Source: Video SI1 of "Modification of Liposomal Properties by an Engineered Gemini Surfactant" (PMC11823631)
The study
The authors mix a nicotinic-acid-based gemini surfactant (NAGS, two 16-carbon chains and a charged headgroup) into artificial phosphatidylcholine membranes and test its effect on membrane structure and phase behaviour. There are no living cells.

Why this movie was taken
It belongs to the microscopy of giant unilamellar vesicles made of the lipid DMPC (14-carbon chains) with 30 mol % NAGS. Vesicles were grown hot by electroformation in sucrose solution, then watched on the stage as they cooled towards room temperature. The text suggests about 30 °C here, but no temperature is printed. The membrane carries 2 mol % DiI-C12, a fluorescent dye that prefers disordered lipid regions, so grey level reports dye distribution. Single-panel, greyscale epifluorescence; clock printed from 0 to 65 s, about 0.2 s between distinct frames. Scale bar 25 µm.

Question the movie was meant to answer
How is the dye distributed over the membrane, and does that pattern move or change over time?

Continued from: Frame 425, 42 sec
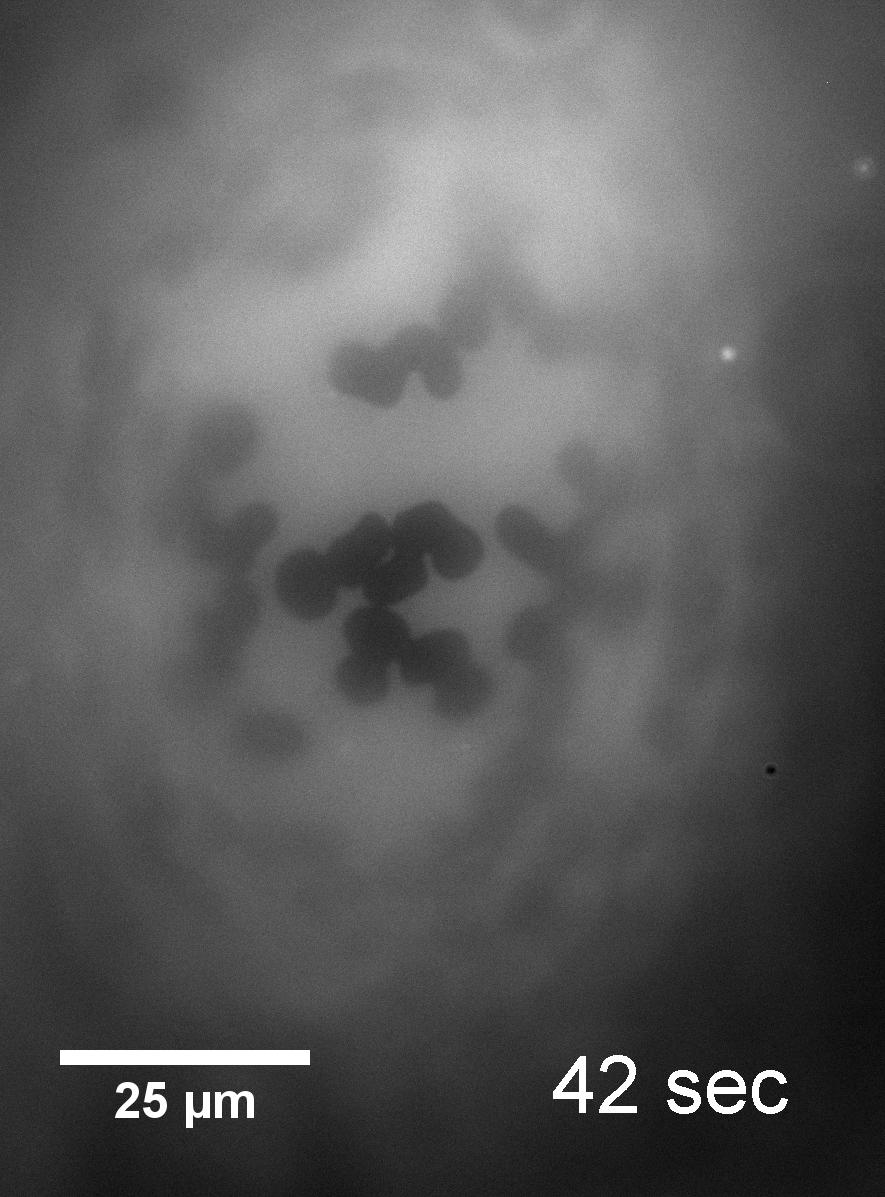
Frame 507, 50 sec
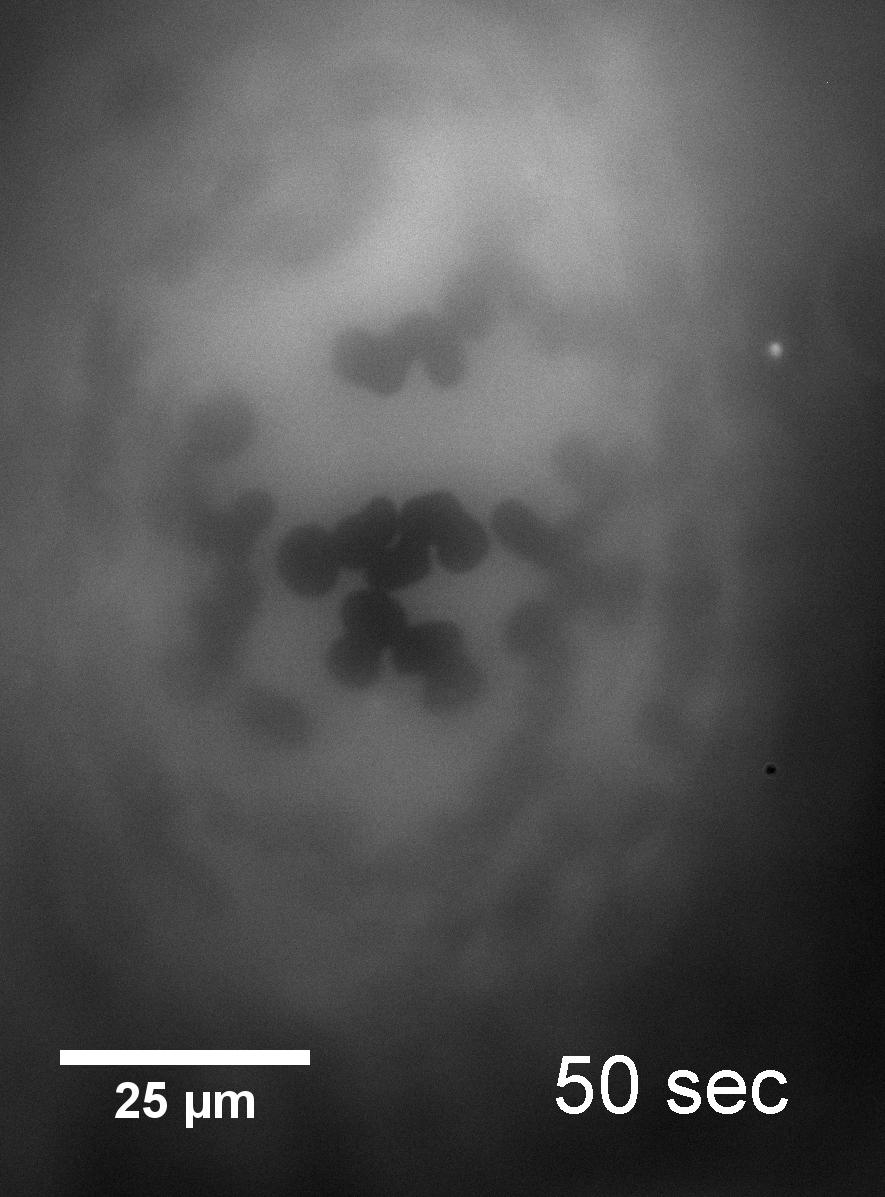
The central pair now turns as a single body within the fluid, dye-rich phase. Over 8 s both clusters rotate gradually by about 5° in the same sense, while the side domains imply only about 1–2° of whole-vesicle turning on top of a shared drift of about 1 µm. Distances between lobes across the hinge hardly change, and the notches persist. Earlier the lower cluster pivoted against its partner, so the junction has probably stiffened or simply feels little torque now. Turning together strengthens the case for adhesion, and the unrounded lobes still favour gel-like domains.

This rotation and the drift bring the central cluster toward the elongated domain on its flank, narrowing their gap from roughly 1.5 to 0.5 µm without clear contact. The upper chain and branched domain remain in apparent contact.

One bright speck wanders about 5 µm and reverses part of its path, so steady flow does not explain every speck. No domain clearly grows, divides or dissolves.

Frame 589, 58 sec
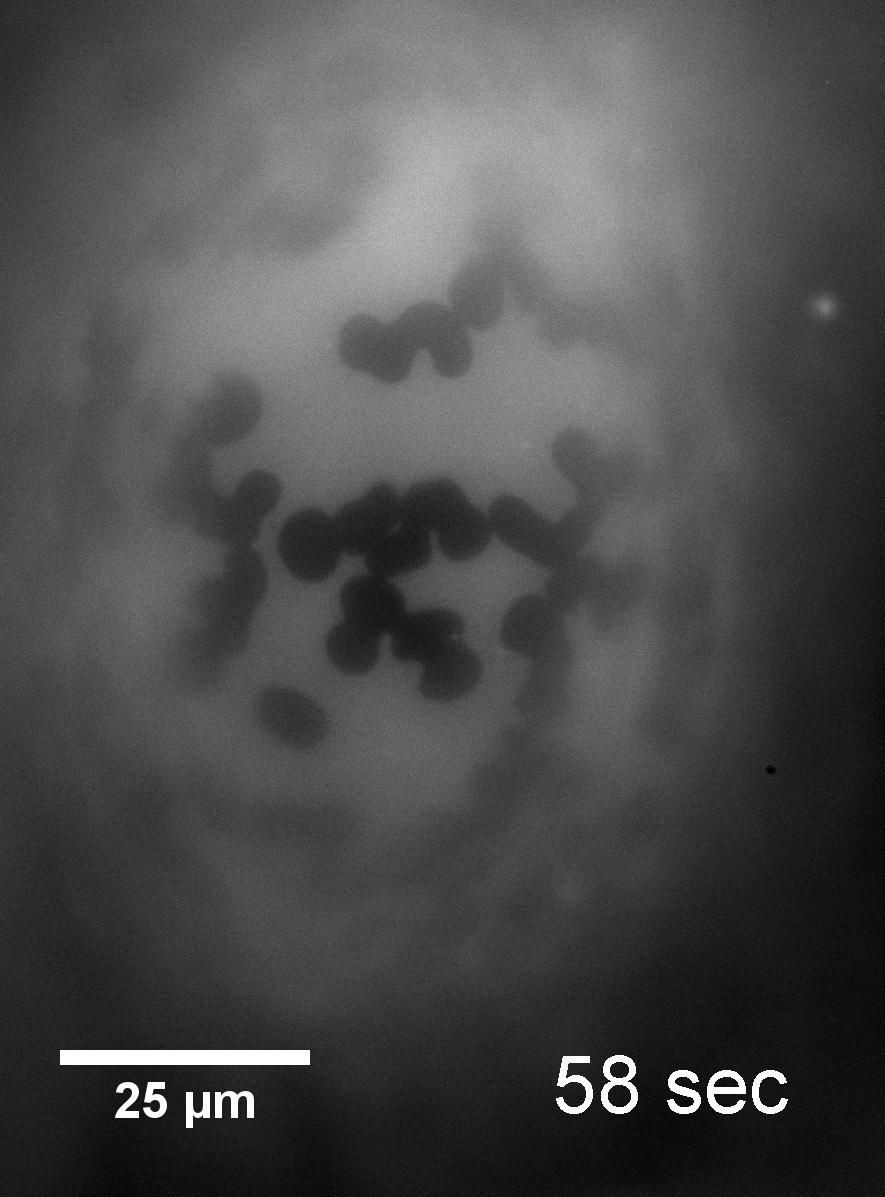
The system's domain pattern looks stable. A focus change blurs the whole vesicle at about 55 s, brings the flanking membrane into view between 56 and 57 s, and partly reverses at 58 s. The sudden sharpening and darkening of side domains therefore do not show new domains or DiI leaving them. The elongated domain beside the central cluster is now clearly one arm of a branched chain reaching up and down that flank, and the opposite side domains also form linked strings. Such lobed chains are expected when stiff domains collide and stick, which probably also explains why side domains move together.

The upper chain meets the now sharper branched lobe at a narrow contact with its notches open. About 26 s on the clock after they apparently met there is still no broad neck, which weakens liquid coalescence further and favours gel-like adhesion. The central pair drifts about 1.5 µm with its hinge intact. Its gap to the flanking arm has become too small to resolve, so they may touch, but the focus change leaves this uncertain.

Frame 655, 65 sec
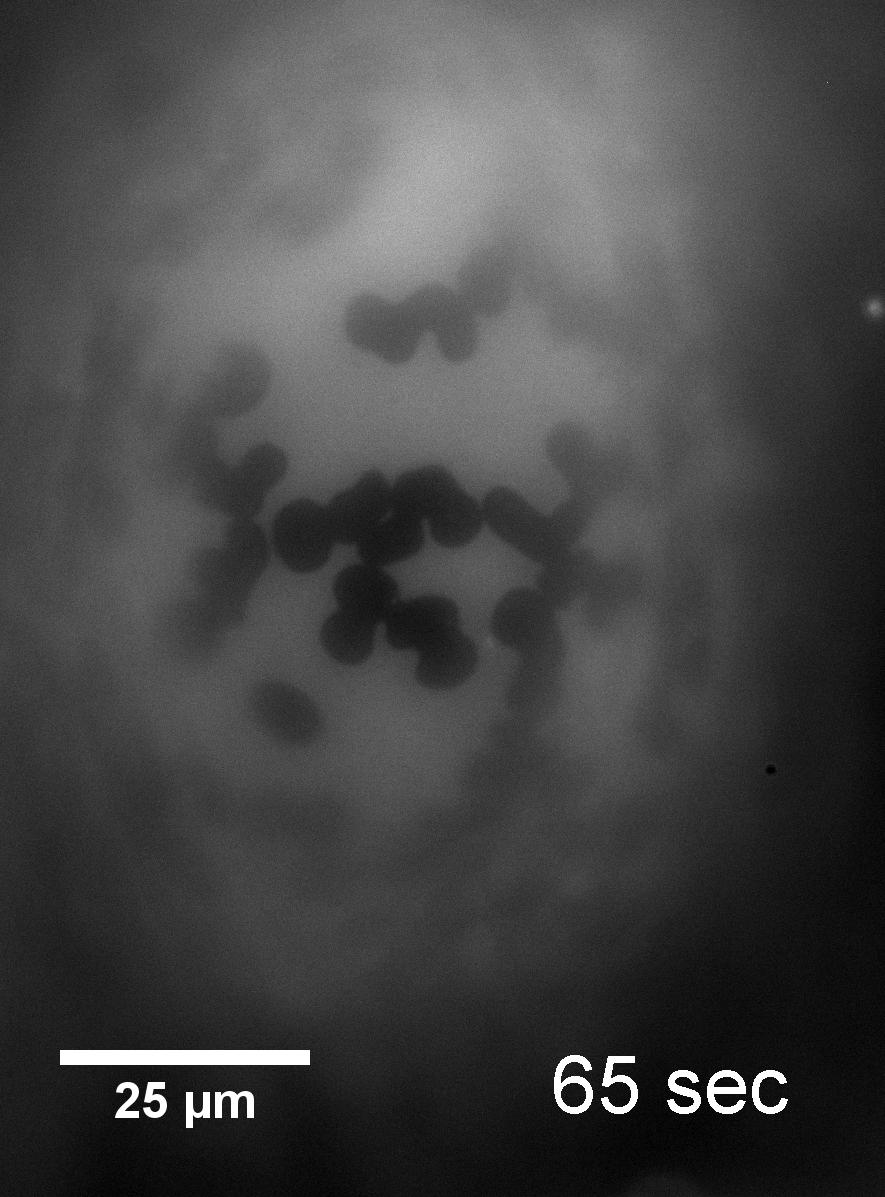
The fluid, dye-rich phase still lets large groups of domains slide past one another. Over 7 s the chain on one flank travels about 2.5 µm, while the central pair, the lone disc and the opposite flank move only about 0.7–1.5 µm. A simple vesicle turn does not fit, because the central pair barely rotates and lags well behind its moving neighbour. Weak membrane flow is probably adding to the drift. This sliding narrows the gap between the central cluster and the faster chain from about 1.5 to under 1 µm, without clear contact.

The central pair keeps pace with the branched chain on its other side, making adhesion there more plausible, though their junction remains unresolved. The upper chain and branched lobe stay together, with no broad neck about 33 s after apparent contact.

Across 65 s the answer is consistent: domains move and meet, but none clearly rounds, fuses, grows or dissolves. Gel-like domains in fluid membrane remain the best reading, though DiI cannot prove molecular order or NAGS enrichment.

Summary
This giant vesicle has a two-phase membrane of DMPC with 30 mol % NAGS. A continuous DiI-rich phase carries many dye-poor domains, already formed at 0 s. The surrounding phase behaves as a fluid: over 65 s on the clock it carries the central clusters about 7–8 µm, while one flank moves only about 5–6 µm and in a partly different direction, so whole-vesicle drift is combined with sliding between domains. A thin dye-rich strip between the two central clusters closes by about 10–11 s. As it closes the lower one swings about the new contact, and between 42 and 50 s both turn together. The upper bent chain reaches a branched domain by about 32 s, and their notches are still open at 65 s. The central cluster also closes a gap of about 4 µm to a flanking chain until any remaining gap is unresolved. Lobes are neither seen to round up nor to merge, grow or dissolve. The domains are probably gel-like and perhaps NAGS-enriched, so they meet and stick without coalescing, as solid domains do in other fluid membranes (PMC11358708). Gradual dimming is probably bleaching, because the pattern persists.

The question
DiI is unevenly distributed: it fills a continuous phase and is depleted from discs, bent chains and branched clusters built of lobes about 5–7 µm across. The pattern does move and rearrange, while individual domain shapes stay almost constant. For the in-focus part of this one vesicle, the movie answers this clearly. The frames at 8, 16 and 50 s show the central contact and the turning, and those at 24, 34 and 65 s show the upper contact and its lack of fusion. Sharpening between 56 and 57 s is a focus change, and about 3 s of recording is probably missing at 34 s, so speeds across that point are unreliable. The movie only partly answers what the domains are: DiI shows neither molecular order nor composition, and a very viscous liquid is not excluded. Without a temperature reading or the onset of separation, it cannot show how the domains formed.

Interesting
1. The central pair's junction seems to stiffen. Its angle opens by roughly 15° between 8 and 16 s, as contact forms, then changes by only a few degrees through 65 s even while the pair turns by about 13°. A point contact may have widened into a bond, or the driving flow may have weakened. My confidence is moderate. Tracking many contacts under controlled shear, or pulling pairs apart with optical tweezers, would test this.

2. Lobes are similar in size, whether alone or joined. The clusters may therefore have assembled from discs that nucleated at about the same time and grew before colliding. My confidence is moderate, since formation was not seen and branched growth is possible. Imaging from the onset of separation at different cooling rates would distinguish these.

3. Domains neither grow nor dissolve visibly over 65 s. The upper central cluster covers about 190 µm² throughout, within about 2% to 50 s and 7% after refocusing. The phases may be near equilibrium at a steady temperature, or exchange and ripening may be slow. Another movie from this study, with its clock at 415–435 s and apparently recorded after further cooling, shows broader, ragged-edged dye-poor patches, so growth probably resumes on cooling. My confidence is low, because area is hard to measure through focus changes and that vesicle may be a different one. Confocal area measurements during logged temperature steps, with bleaching recovery in each phase, would test this and the gel-like reading.

